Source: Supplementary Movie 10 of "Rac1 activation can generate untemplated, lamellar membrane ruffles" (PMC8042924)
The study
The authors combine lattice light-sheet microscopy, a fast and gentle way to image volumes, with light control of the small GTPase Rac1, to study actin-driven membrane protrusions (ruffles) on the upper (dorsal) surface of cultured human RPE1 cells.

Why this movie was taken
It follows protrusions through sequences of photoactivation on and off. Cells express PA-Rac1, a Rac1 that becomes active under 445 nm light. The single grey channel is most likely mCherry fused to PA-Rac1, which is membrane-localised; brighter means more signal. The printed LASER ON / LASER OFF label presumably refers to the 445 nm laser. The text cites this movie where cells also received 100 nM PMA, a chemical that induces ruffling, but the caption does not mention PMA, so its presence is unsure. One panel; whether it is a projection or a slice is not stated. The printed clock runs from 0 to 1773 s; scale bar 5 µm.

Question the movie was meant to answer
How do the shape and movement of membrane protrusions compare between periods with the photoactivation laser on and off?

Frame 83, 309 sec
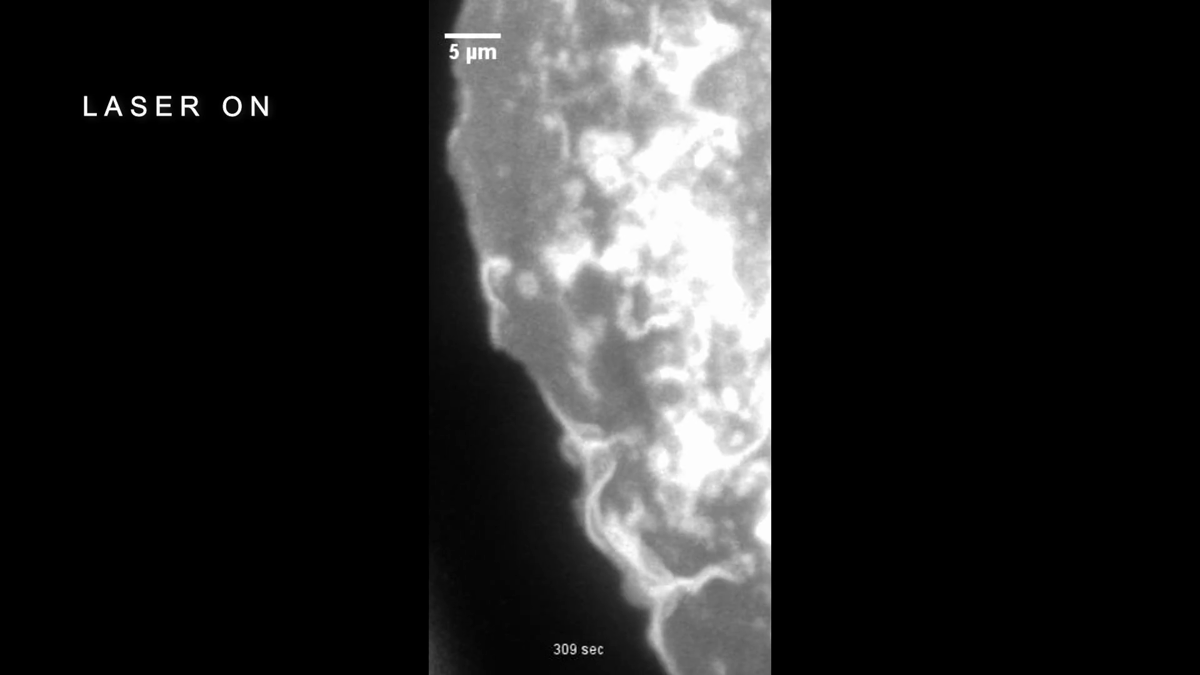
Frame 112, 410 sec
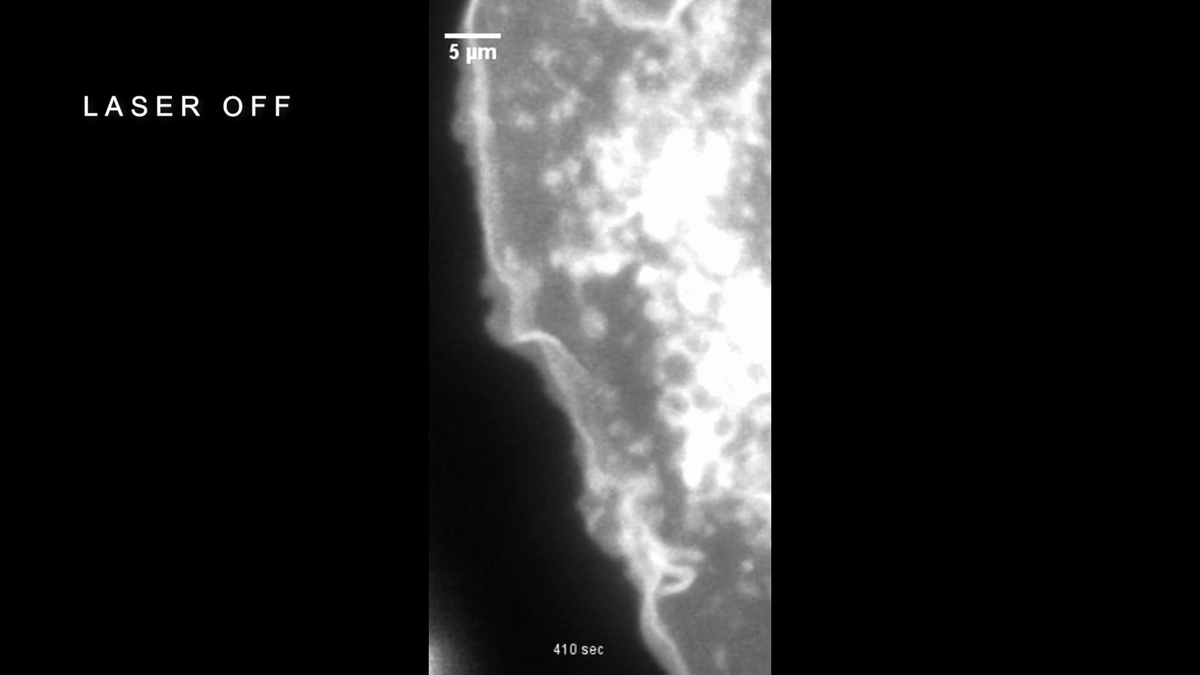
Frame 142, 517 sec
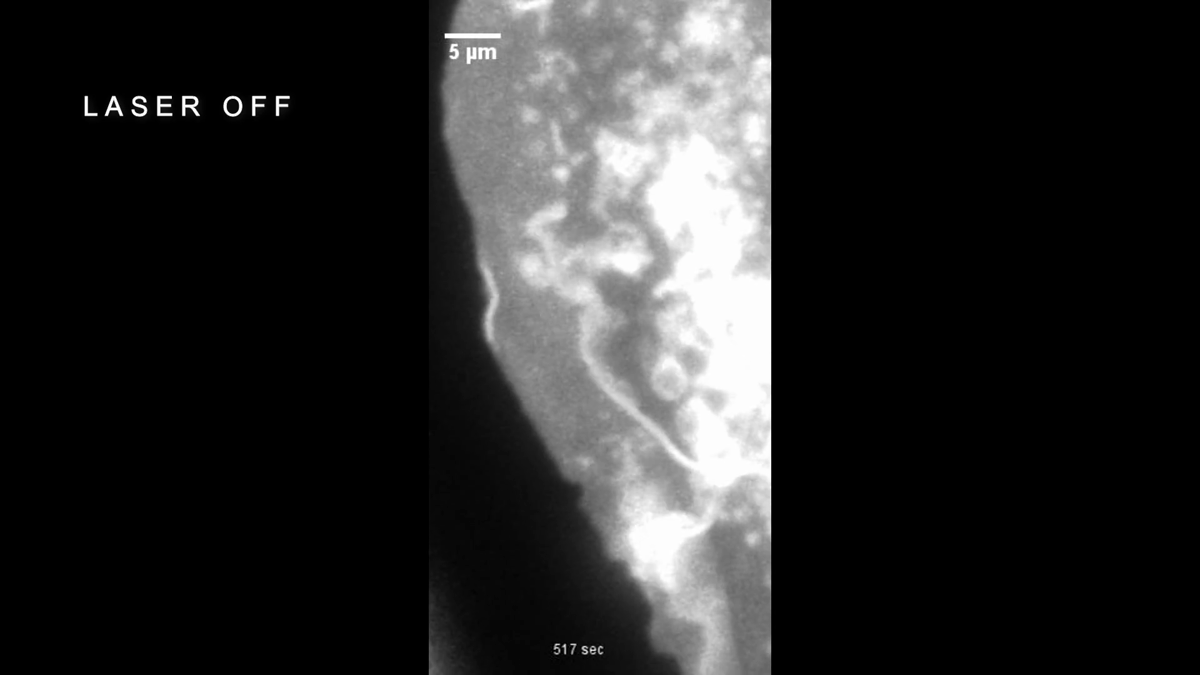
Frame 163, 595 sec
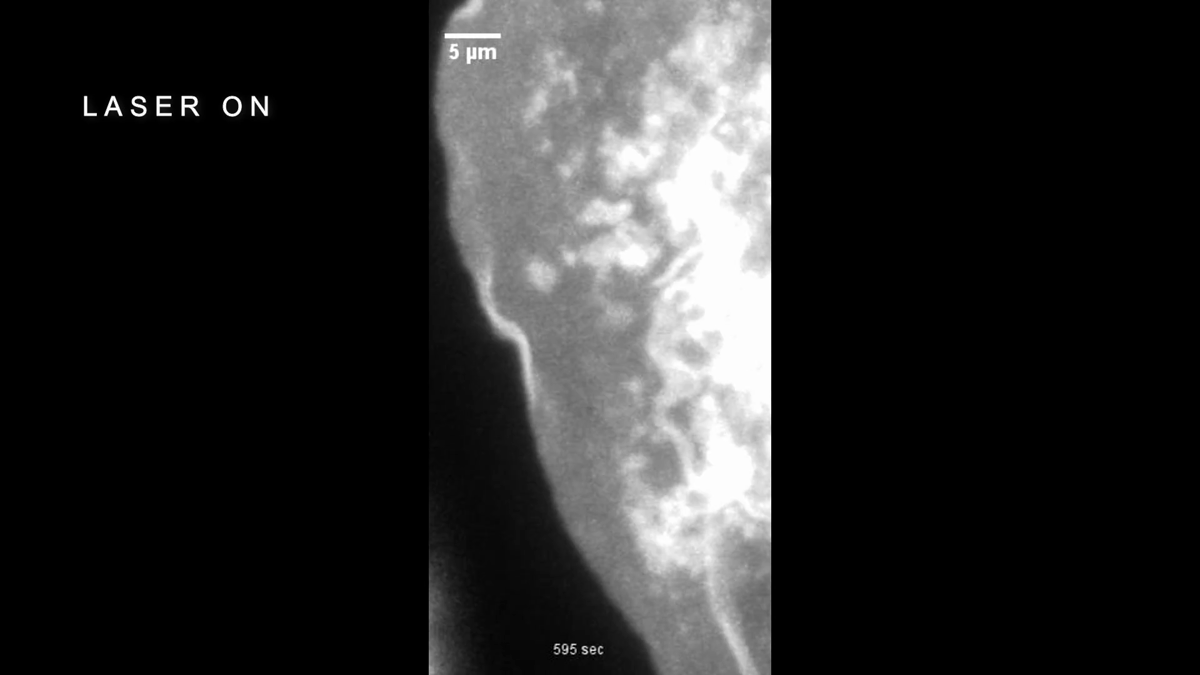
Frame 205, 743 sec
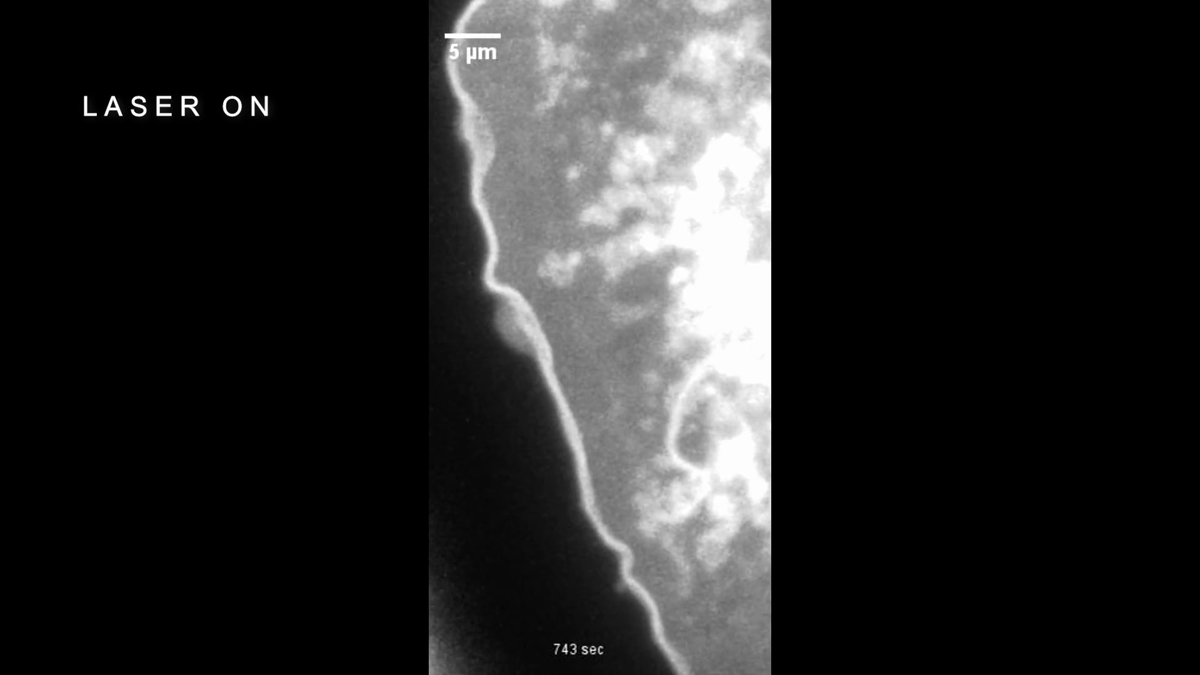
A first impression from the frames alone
Rac1 photoactivation folds the margin and draws it back instead of spreading it. Seen: long bright ridges line most of the margin in the light (362, 666 and 743-815 s), and the notes record less visible cell area at the end than at the start of each light period. The largest gain came in the second dark period. Established: Rac1 usually promotes lamellipodial assembly. Inference: with PA-Rac1 active across the whole edge, extra branched actin may feed lifting and retrograde flow more than net advance, possibly because adhesion cannot keep up. The light periods are few and confounded with elapsed time.

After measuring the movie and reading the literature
Lit cell edge extends, then curls up
In this one cell the edge ended all three light periods further back and lined with a bright ridge, but most of the loss was one sudden curling-up about 150 seconds into the third period, and extension followed by curling under light-activated Rac1 is already described.

What cannot be shown comes first. The claim that light draws the margin back needs randomised light timing, a light-insensitive PA-Rac1 and several cells; none exists here. The proposed mechanism, retrograde flow with poor adhesion, needs actin and adhesion markers; there are none. The test that could be run, the on/off difference in edge velocity, gives circular-shift p = 0.06, and 0.17 without one event. Ridge coverage gives p = 0.07, and 0.09 without the late ridge.

What is seen, in one cell: 3 of 3 light periods end with the edge further in (by 0.75, 0.30 and 2.09 µm) and more ridged, while the second dark period gains 1.26 µm. The first reader's description therefore stands. The word 'instead' does not: 2 of 3 light periods begin with advance, and the big loss in light 3 comes only about 150 s in, a median of 2.0 µm between 702 and 750 s with the interior still.

That loss has the signature of a lift-off. Rows that gained a ridge moved in by 2.45 µm, rows that did not by 0.27 µm; and all 6 edge retreats that began before 790 s came with new ridge. So retreat goes with folding. It goes less firmly with light: 3 of the 6 were in light, 1 was wholly dark and 2 straddled a switch, one starting before the light. The final dark period shows no recovery.

Movie 8 is most likely the same cell in a transposed view (0.72 against 0.30-0.38 for controls at frame 1), so it supports the geometry of an upright band at the margin, and its caption suggests PMA here, but it adds no second cell. Height was not measured. Movie 3, another cell, does not lose area in light: up 2.5-2.8% between frames 108 and 141, with a weak, threshold-dependent slope. Fig. 1f of the paper also marks increased protrusion in light.

The paper names and plots lift-offs of lamellipodia (Fig. 3c) and shows ruffles forming along the margin in PMA-treated cells (Fig. 4). Fig. 2, on repeated stimulation, plots ruffle height and not edge position. The nearest paper opened, PMC4029798, describes PA-Rac1 lamellipodia that extend and then curl up while light stays on. This is a new case of that known sequence. Net loss of outline in light is the only new element, counted in one cell, and the other cell measured speaks against it.

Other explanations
1. Spontaneous or PMA-driven lift-off cycles that happened to fall mostly in light (about 0.4; same geometry, different trigger). For: 1 of 6 events wholly dark, 1 begun before light; p = 0.06, and 0.17 without one event; Movie 8's caption says PMA was present. Against: ridge coverage ends higher in 3 of 3 light periods and fades in dark 2 and dark 3.

2. Decline with time, bleaching or phototoxicity (about 0.15 as main cause). For: no recovery in dark 3. Against: 1.26 µm regained in dark 2; the main drop takes under a minute.

3. Rac1 activation pulls back an attached margin (about 0.07). For: net loss in 3 of 3 light periods. Against: 2 of 3 begin with advance; rows without a ridge barely moved; Movie 3 does not lose area in light.

4. Drift, focus or display scaling (about 0.03). Against: interior registration with working control; parallel thresholds; retreat differs by row with ridge.

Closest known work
Nearest: PMC4029798 (opened by keyword passages). PA-Rac1 in PC-3 cells: under 445 nm light the lamellipodium extends for 5-6 min, then curls up its leading edge and ruffles until the light is removed, when both recede. Same: extension, then upward curling in continued light. Differs: local irradiation, no PMA in the passages read, no net loss described in light, recession in the dark.

PMC8042924 (source, opened): lift-offs of lamellipodia under stimulation; no per-period edge measurement found.

PMC10297213 (opened by passages): model of protrusion and retraction in ruffling that leaves out folds detaching from the surface; background only.

PMC7407199, PMC8942371: search openings only; leads, not tests.

Left as new: net loss of projected edge over each light period, in one cell.

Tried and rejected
Drift: rejected. Threshold artefact: rejected. Movie 8 as an independent repeat: rejected as most likely the same cell. Its edge trace correlates with this movie's at r = 0.68 by printed clocks; r rose further at 30-60 s lag, and reached 0.83 with a free stretch and offset, so the two clocks do not align exactly. Retreat locked to light onset: rejected for light 1 and 3. First frame sheets missed the margin and were not used. A combined script returned nothing and was rerun in two parts. Movie 3 area caveats: rendered view, neighbour partly included, gain continues after light-off; its light-period slope is small and depends on threshold (0.097, 0.037, 0.012% per frame).

